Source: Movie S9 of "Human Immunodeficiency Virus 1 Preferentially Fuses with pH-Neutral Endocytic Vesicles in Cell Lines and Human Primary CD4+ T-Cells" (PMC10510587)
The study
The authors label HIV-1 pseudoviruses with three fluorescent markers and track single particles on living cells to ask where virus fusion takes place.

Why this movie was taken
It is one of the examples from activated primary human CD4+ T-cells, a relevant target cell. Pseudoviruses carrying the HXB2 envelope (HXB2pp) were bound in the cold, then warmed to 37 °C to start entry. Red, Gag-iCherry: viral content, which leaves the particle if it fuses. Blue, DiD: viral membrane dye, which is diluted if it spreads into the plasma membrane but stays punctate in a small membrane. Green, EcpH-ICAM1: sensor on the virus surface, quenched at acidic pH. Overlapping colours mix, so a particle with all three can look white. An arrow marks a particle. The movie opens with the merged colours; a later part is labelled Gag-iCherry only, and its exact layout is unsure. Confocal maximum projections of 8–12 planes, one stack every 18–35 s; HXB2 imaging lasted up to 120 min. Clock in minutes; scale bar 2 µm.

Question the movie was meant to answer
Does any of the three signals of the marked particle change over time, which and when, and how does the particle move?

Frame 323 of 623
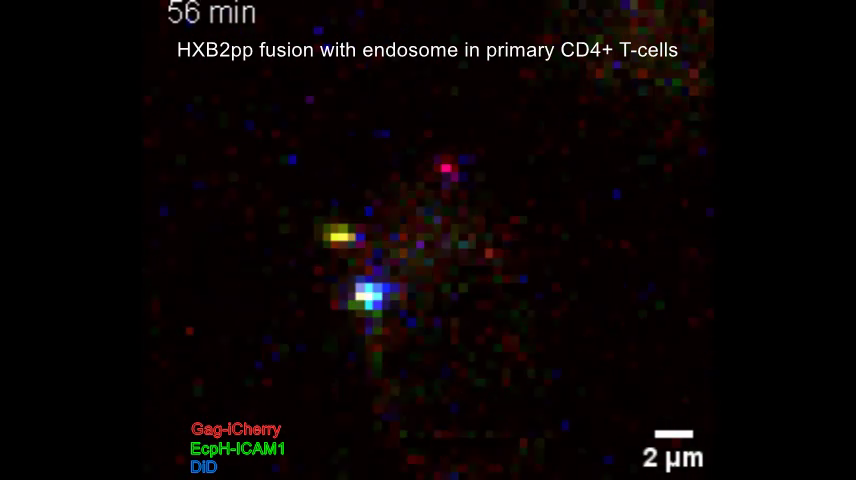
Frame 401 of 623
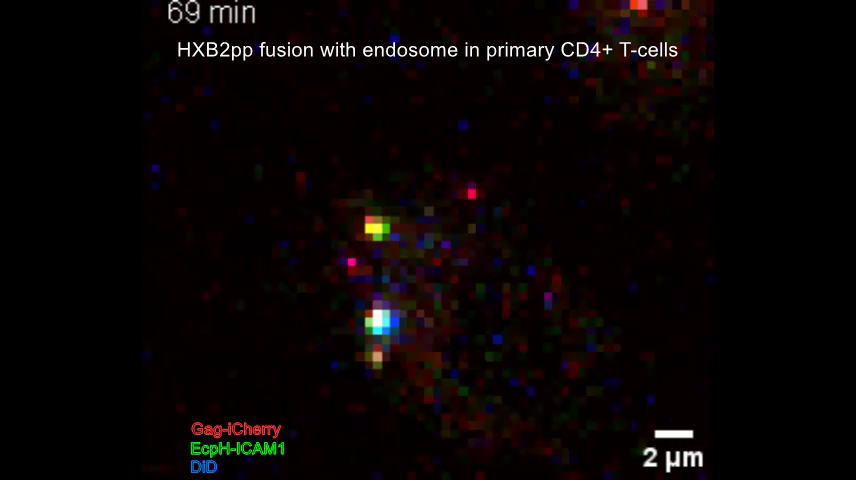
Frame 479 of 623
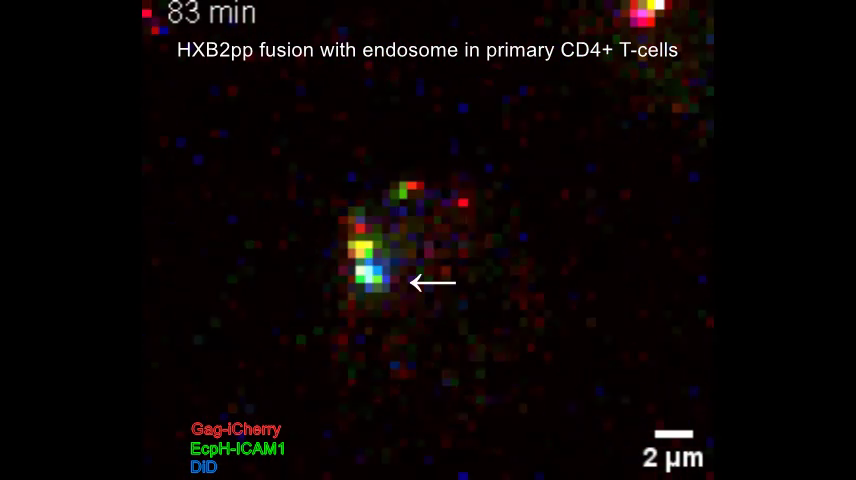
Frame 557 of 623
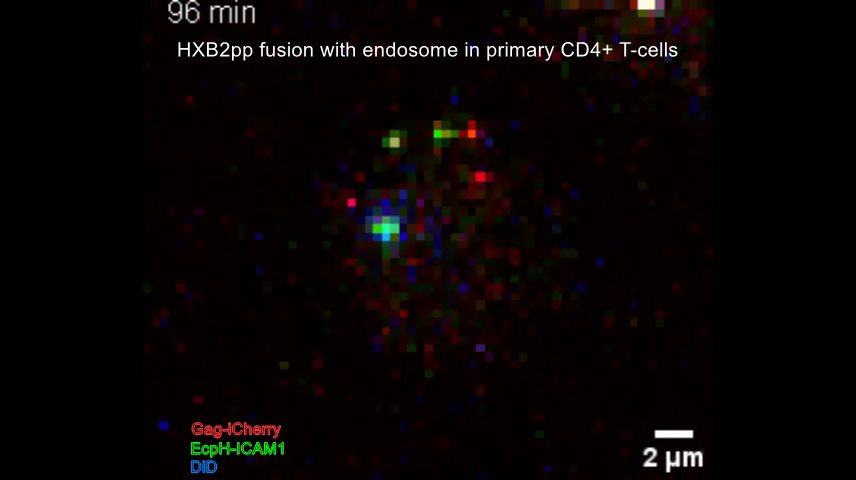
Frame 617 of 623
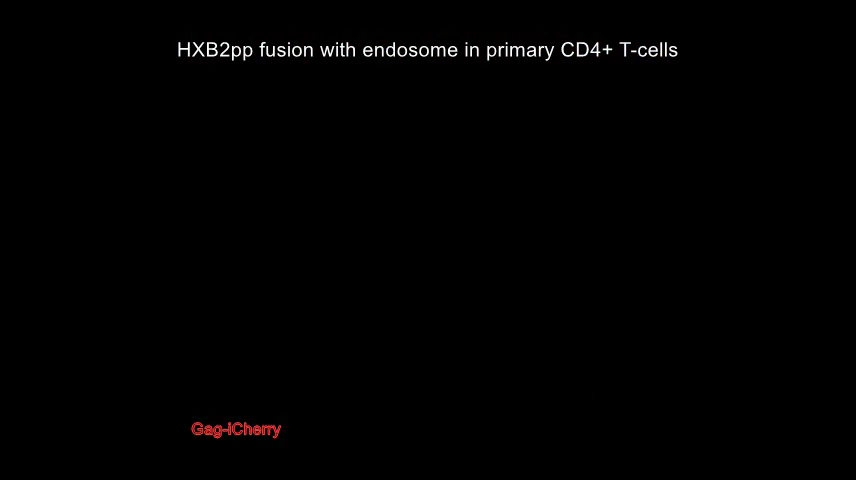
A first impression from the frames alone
Late, selective loss of viral content with membrane dye and pH sensor kept. Seen: the core is bright in all three markers at 76 min, keeps DiD and EcpH-ICAM1 with little Gag-iCherry at 79 min, and is DiD/EcpH-ICAM1 only at 96 and 104 min. Neighbouring virions and an adjacent cell still show Gag-iCherry, so general bleaching is a poor explanation. Established: fusion in a small membrane compartment should release content but keep DiD punctate, and an unquenched sensor means near-neutral surroundings. Inference: late fusion from a near-neutral endosome fits. Content leakage through a spontaneous membrane defect gives the same readout. The long lag is striking because the virus stayed near neutral for more than 75 min.

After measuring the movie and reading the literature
Late HIV content loss, already published, not clean
About 78 minutes after warming, one marked HIV spot on a T cell loses most of its red content marker but keeps its membrane dye and pH sensor, as the paper itself reports; however, red comes back on the spot for about two minutes soon afterwards, so this one example is less clean than the published trace suggests.

The test that matters most for a fusion reading, that lost content stays lost, came out against it in this one particle. After the drop at 77.6 min, red contrast is 70 or more in 10 of 83 frames, seven of them consecutive at 81.4-83.4 min, reaching 136 against a late null whose 99th percentile is 62. In frames 481-485 this is a separate red peak on the target, divided by a trough from a yellow neighbour. None of 150 spots moving with the target had such a run. Inhibitor, Env-negative, quencher and raw z-stack tests cannot be run from these movies.

What the first reader described is nevertheless there. The object carries all three labels for over 70 minutes while moving with the cell. Red contrast is 165 at 60-72 min, 35 at 77.4-81.2 min and 12-36 at 87-105 min, while dye and sensor remain visible to 105 min apart from focus-like excursions in which both dim. Other red spots keep their signal to about 95 min, so bleaching is a poor explanation. Green and blue are clipped at the core; in a wider disk, red falls from 58 to 21 while green goes from 89 to 81. The return frames are also slightly brighter in green and blue, so focus may explain part of the return, as it may of the dip at 72-75 min.

Released content cannot come back. Either one virion fused and a second red particle then sat on the spot, or the 'particle' is a group whose red member moves on and off. I put late fusion at a near-neutral site at about 50%, and companion exchange at about 40%. A spontaneous membrane defect, seen by the same group with earlier labelling (PMC4749635), stays possible at about 8%. Fusion, an internal position and neutral pH are inferred, not shown, for this particle.

The same colour change is seen, mostly by eye, in 2 of 2 other endosome movies (S8, S11); the plasma-membrane and acidic-entry movies (S10, S6) differ. Fig. S5A plots S11 as a clean drop.

The finding is not new. Text, Fig. 6B, Fig. 7B and the S9 legend report this event as delayed fusion near 78-80 min, the latest of 40. Not reported is the rebound: the plotted red trace shows the earlier dip but stays near zero afterwards. The authors' mask and tracking are unavailable, so this is a caution about one example, checkable in raw z-stacks, not a shown error.

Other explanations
(1) An unresolved group, or an EcpH/DiD-bright body with a separate iCherry-positive companion that moves on and off it: about 40%. For: dip, recovery, loss, return, loss; broad multi-pixel blue spot; red/yellow particles touching it at 72-77 min; return run not matched at 150 offsets; pixels about 0.5 um and maximum projection. Against: red steady on target for 72 min while the object moved, and mostly off afterwards.
(2) Spontaneous content leak through a membrane defect: about 8%. For: same group, EcpH-ICAM particles, AMD3100-insensitive (PMC4749635). Against: 2023 protocol lowered EcpH-ICAM1 and reports inhibitor-sensitive events. Does not explain the return either.
(3) Bleaching or focus alone: about 2%. Against: other red spots persist to 95 min; red falls from 58 to 21 and later 13 at nearly constant green (89, 81, 80). Focus may still contribute to the 72-75 min dip and to part of the return.
(4) Tracking switched object: unlikely; position and blue dominance are continuous through the loss.

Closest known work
PMC10510587 (opened): the same event, fully reported; what is left is only the unmentioned 81-84 min return. PMC4749635 (opened, passages): HXB2 Gag-imCherry/EcpH-ICAM particles lose content at neutral pH; there spontaneous and AMD3100-insensitive, no DiD. PMC3297528 (opened, passages): single-virus content release with membrane dye kept in CEM cells (7 of 1238 particles) and bulk evidence for endocytic entry in primary CD4+ T cells; no pH sensor. PMC3739801 (opened, passages): transient pore closure pauses iCherry release for 10-20 s in ASLV-A pseudoviruses; a pause, not a return.

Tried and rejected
Bleed from the yellow neighbour as source of the 481-485 red: rejected by the trough and by low target red when it was as close or closer; not rejected for frame 513. Unrelated chance crossing: disfavoured, 0 of 150 offsets had a run of 7 frames or more; the null does not cover a particle bound to the target. General bleaching: rejected to 95 min. Duplicated or spliced frames: none among kept frames before the closing card, which is black apart from text. Pore flicker as cause of the return: rejected by inference, a check shows pauses only. Neighbour distance versus target red: no correlation (0.02). Failed measurements: S10 tracking locked onto noise and S11 tracking failed late, so neither is used.

